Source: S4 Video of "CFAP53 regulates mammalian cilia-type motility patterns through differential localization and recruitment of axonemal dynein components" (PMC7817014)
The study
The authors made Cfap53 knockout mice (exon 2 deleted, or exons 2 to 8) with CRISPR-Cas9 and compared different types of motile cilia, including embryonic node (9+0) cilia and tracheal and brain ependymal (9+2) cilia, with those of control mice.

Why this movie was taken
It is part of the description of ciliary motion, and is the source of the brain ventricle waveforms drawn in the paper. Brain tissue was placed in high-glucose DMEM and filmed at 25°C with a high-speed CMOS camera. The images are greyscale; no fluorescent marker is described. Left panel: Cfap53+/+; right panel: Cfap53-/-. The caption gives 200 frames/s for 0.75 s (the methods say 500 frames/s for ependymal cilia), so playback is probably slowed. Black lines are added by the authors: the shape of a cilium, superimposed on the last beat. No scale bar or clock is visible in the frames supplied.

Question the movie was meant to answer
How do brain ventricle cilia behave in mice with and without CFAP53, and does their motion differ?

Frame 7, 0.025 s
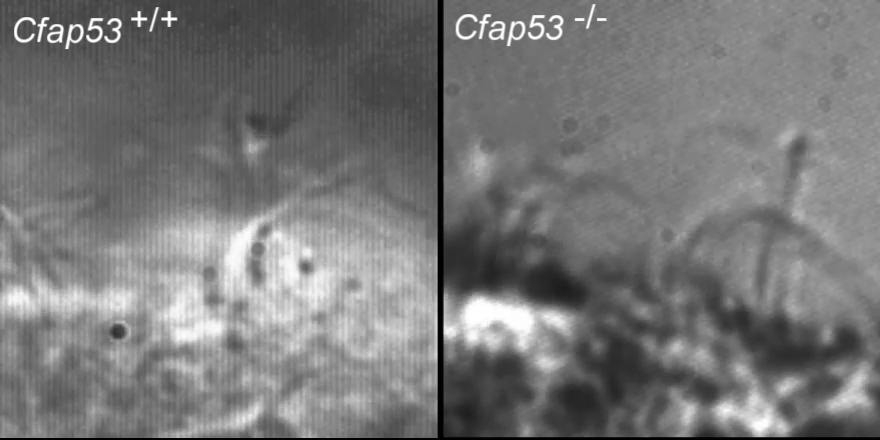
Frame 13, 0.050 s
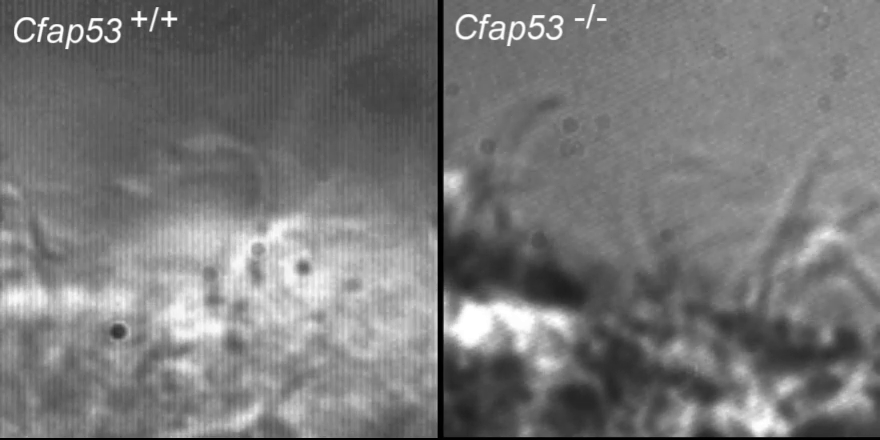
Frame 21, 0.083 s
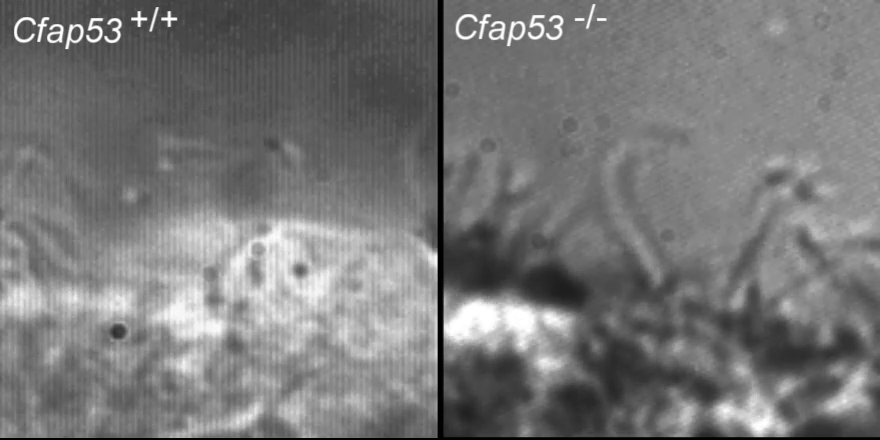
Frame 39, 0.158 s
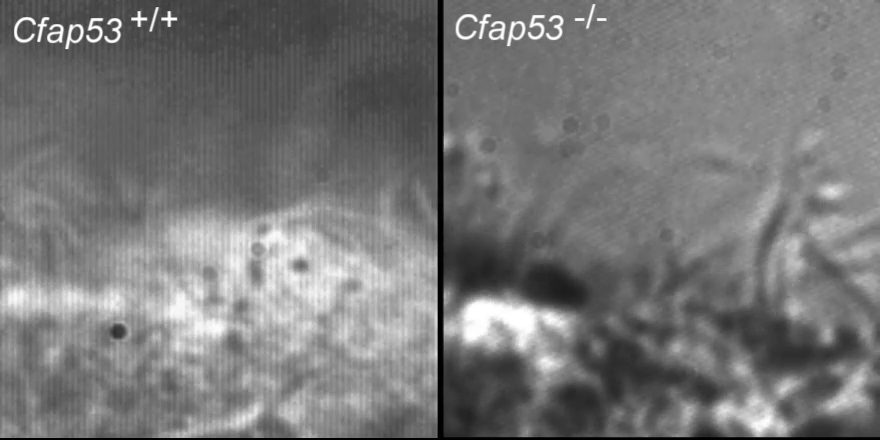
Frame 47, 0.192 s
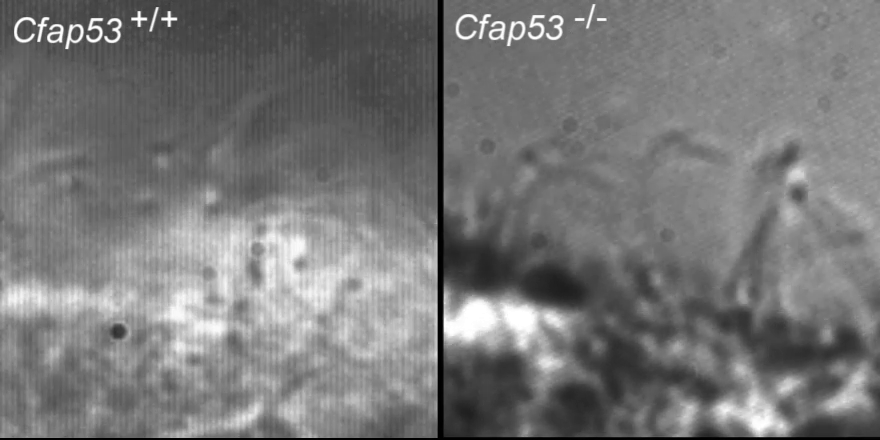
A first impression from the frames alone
Control tips may give a repeating rhythm the notes did not find: about 0.18-0.19 s. Seen: compact bright or dark tips with short crossing segments appear above the dome near 0.021-0.025, 0.192-0.212, 0.383-0.404, 0.571-0.575 and 0.750 s, spaced about 0.18-0.19 s. The summary found no clear common repeat and relied on one traced cilium (0.19 s or more). Inference: this is a second control rate that agrees with the trace, so slow control beating in label time is probably not a fault of tracing one cilium. Similar tip clusters near 0.104-0.125 and 0.48 s do not fit the series; they could be another cilium at a different phase, or a rhythm of half this period with beats missed.

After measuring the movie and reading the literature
Control brain cilia repeat about every 37 frames
In the normal-mouse half of the film, a cluster of cilium tips above one bulging cell comes back five times at steady intervals of about 37 camera frames, which is 0.18 s only if the caption's 200 frames per second is right.

Two limits come first. The untraced raw recording and its true frame rate, which would settle beats per second, are not available. And every test that does not single out compact tips failed to find a control rhythm: optical flow, whole-image recurrence and patch recurrence were null at 37 frames, though they find the mutant beat easily. A power test of the spot signal was also not significant overall.

Motile cilia on the brain ventricle wall beat with a stroke and a return. The reader proposed that a cluster of control cilium tips reappears about every 0.18-0.19 s, a second estimate of beat rate besides the one traced cilium.

That series is there, in one tuft. With duplicate frames removed and drawn lines blanked, spot strength peaks in 5 of 5 named windows: 15, 200, 390, 570 and 750 ms, a 184 ms period with residuals of 5 ms or less. Two of 7 bright peaks and 4 of 9 dark peaks fall outside it. Autocorrelation is about 0.65 at 37 frames and 0.6 near 74; the two together have p of 0.001-0.003, and six other boxes are negative, but p is about 0.05 if no lag is chosen. One tissue box has an unexplained lag-70 correlation on the free-lag test. Three of the five events precede the lines; the clusters are visible by eye. A 20-frame rhythm is not supported.

Seen: repeated tip clusters. Inferred: that they are one beat cycle of the same cilia, since no cilium was followed from event to event. Neighbouring areas repeat at about 30-33 frames, so this is not a field rate.

The spacing agrees with the authors' trace, about 40 unique frames. The trace and cluster are neighbours and may be one tuft, so this is weak support that the trace is not at fault.

Beats per second remain open. The caption says 200 frames/s, the Methods 500: 5.4 or about 13 Hz. The nearest paper opened gives 11.4 Hz for mouse ependyma at room temperature, favouring the faster clock. Against that, S3, S7 and S8 fit the paper's tracheal plots best at 200. The mutant panel, at 15-17 frames, differs from the others, and the panels' camera patterns differ, so unequal capture is a serious rival to a faster mutant.

Figs 2 and 6 draw ependymal waveforms but plot frequency only for trachea. What is new is one unreported, ordinary number, and a caution against comparing the panels' speeds.

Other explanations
1. Chance alignment of several unsynchronised cilia: for, no field-wide recurrence, flow or overall power significance; against, two-lag p = 0.001-0.003 and residuals of 5 ms or less. About 16%.
2. Half-period rhythm (~20 frames) with missed beats: for, off-series events at 80-120 and 290 ms and 0.2-0.3 at lag 20 before the lines; against, 0.03 at lag 20 over the film against 0.64 at lag 37. About 5%.
3. Drawn lines, duplicated frames or compression: for, one tissue box has an unexplained lag-70 correlation; against, lines blanked, duplicates removed, 3 events before the lines, six boxes negative on the two-lag test. About 4%.
Clock (separate question): (a) both panels at 200 fps, control slow at 5.4 Hz. For: Dnah9 control S9 is 48 frames, 4.2 Hz at 200; S7, S8 and the S3 mutant fit the plotted tracheal ranges at 200 (S8 30-33 frames = 6-6.7 Hz, at or just above the top plotted mutant point; at 500 about 16 Hz, far off the plot). Against: mouse ependyma at room or ambient temperature is about 11 Hz elsewhere. (b) panels differ in capture rate or decimation. For: mutant 15-17 frames, 37/16 is about 2.3, near 500/200; only the control has a strong six-pixel column pattern (a readout difference is inference). I put (a) 40%, (b) 40%, another common rate 20%. These are judgements; the lamp-flicker test for an independent clock was inconclusive.

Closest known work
Nearest: PMC2791093 (opened by passages): mouse lateral ventricle, room temperature, 200 fps, wild-type 11.4 +/- 0.2 Hz (n = 160). Same tissue and kind of measurement; about twice the label-time rate here, close to it at 500 fps. What is left as new is only one unreported number: ~37 frames per cycle for one tuft in S4 Video.
PMC7817014 (source, opened by passages): same movie and traced waveform, no ependymal frequency. PMC3555703 (opened by passages): rat ependyma 27.7 Hz at 30C; it quotes Lechtreck's wild-type mouse ependyma at 10.7 Hz at ambient temperature. PMC10924229 (opened by passages): cultured mouse ependymal cells, medians about 14-21 Hz in controls. PMC7382491 (opened by passages): Rsph9 knockout ependyma, waveform changed but frequency not. PMC10442439 (opened by passages): rat explants 36-48 Hz. PMC3626944 (opened by passages): rat ependyma and human airway at 24 or 37C, no comparable mouse value found. PMC6737950 (opened by passages): Ccdc151 mouse, no rate found in the passages. PMC5651853 (abstract only): three ependymal beat types in mouse.

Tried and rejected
Power spectrum of the spot signal: not significant overall. Mean optical flow over the dome: no significant control peak, though it finds the mutant beat. Whole-image recurrence and patch scan: strong in the mutant (32 patches), 5 patches in control, none at lag 37. Lamp flicker as an independent clock: inconclusive. The first spot analysis let line edges into the filter; redone with lines blanked beforehand. A check returned nothing and was rerun as a check. A strip meant as control background also carried the rhythm, probably because cilia swing through it; other boxes were used as negatives. Following one named cilium across successive cycles was not done.

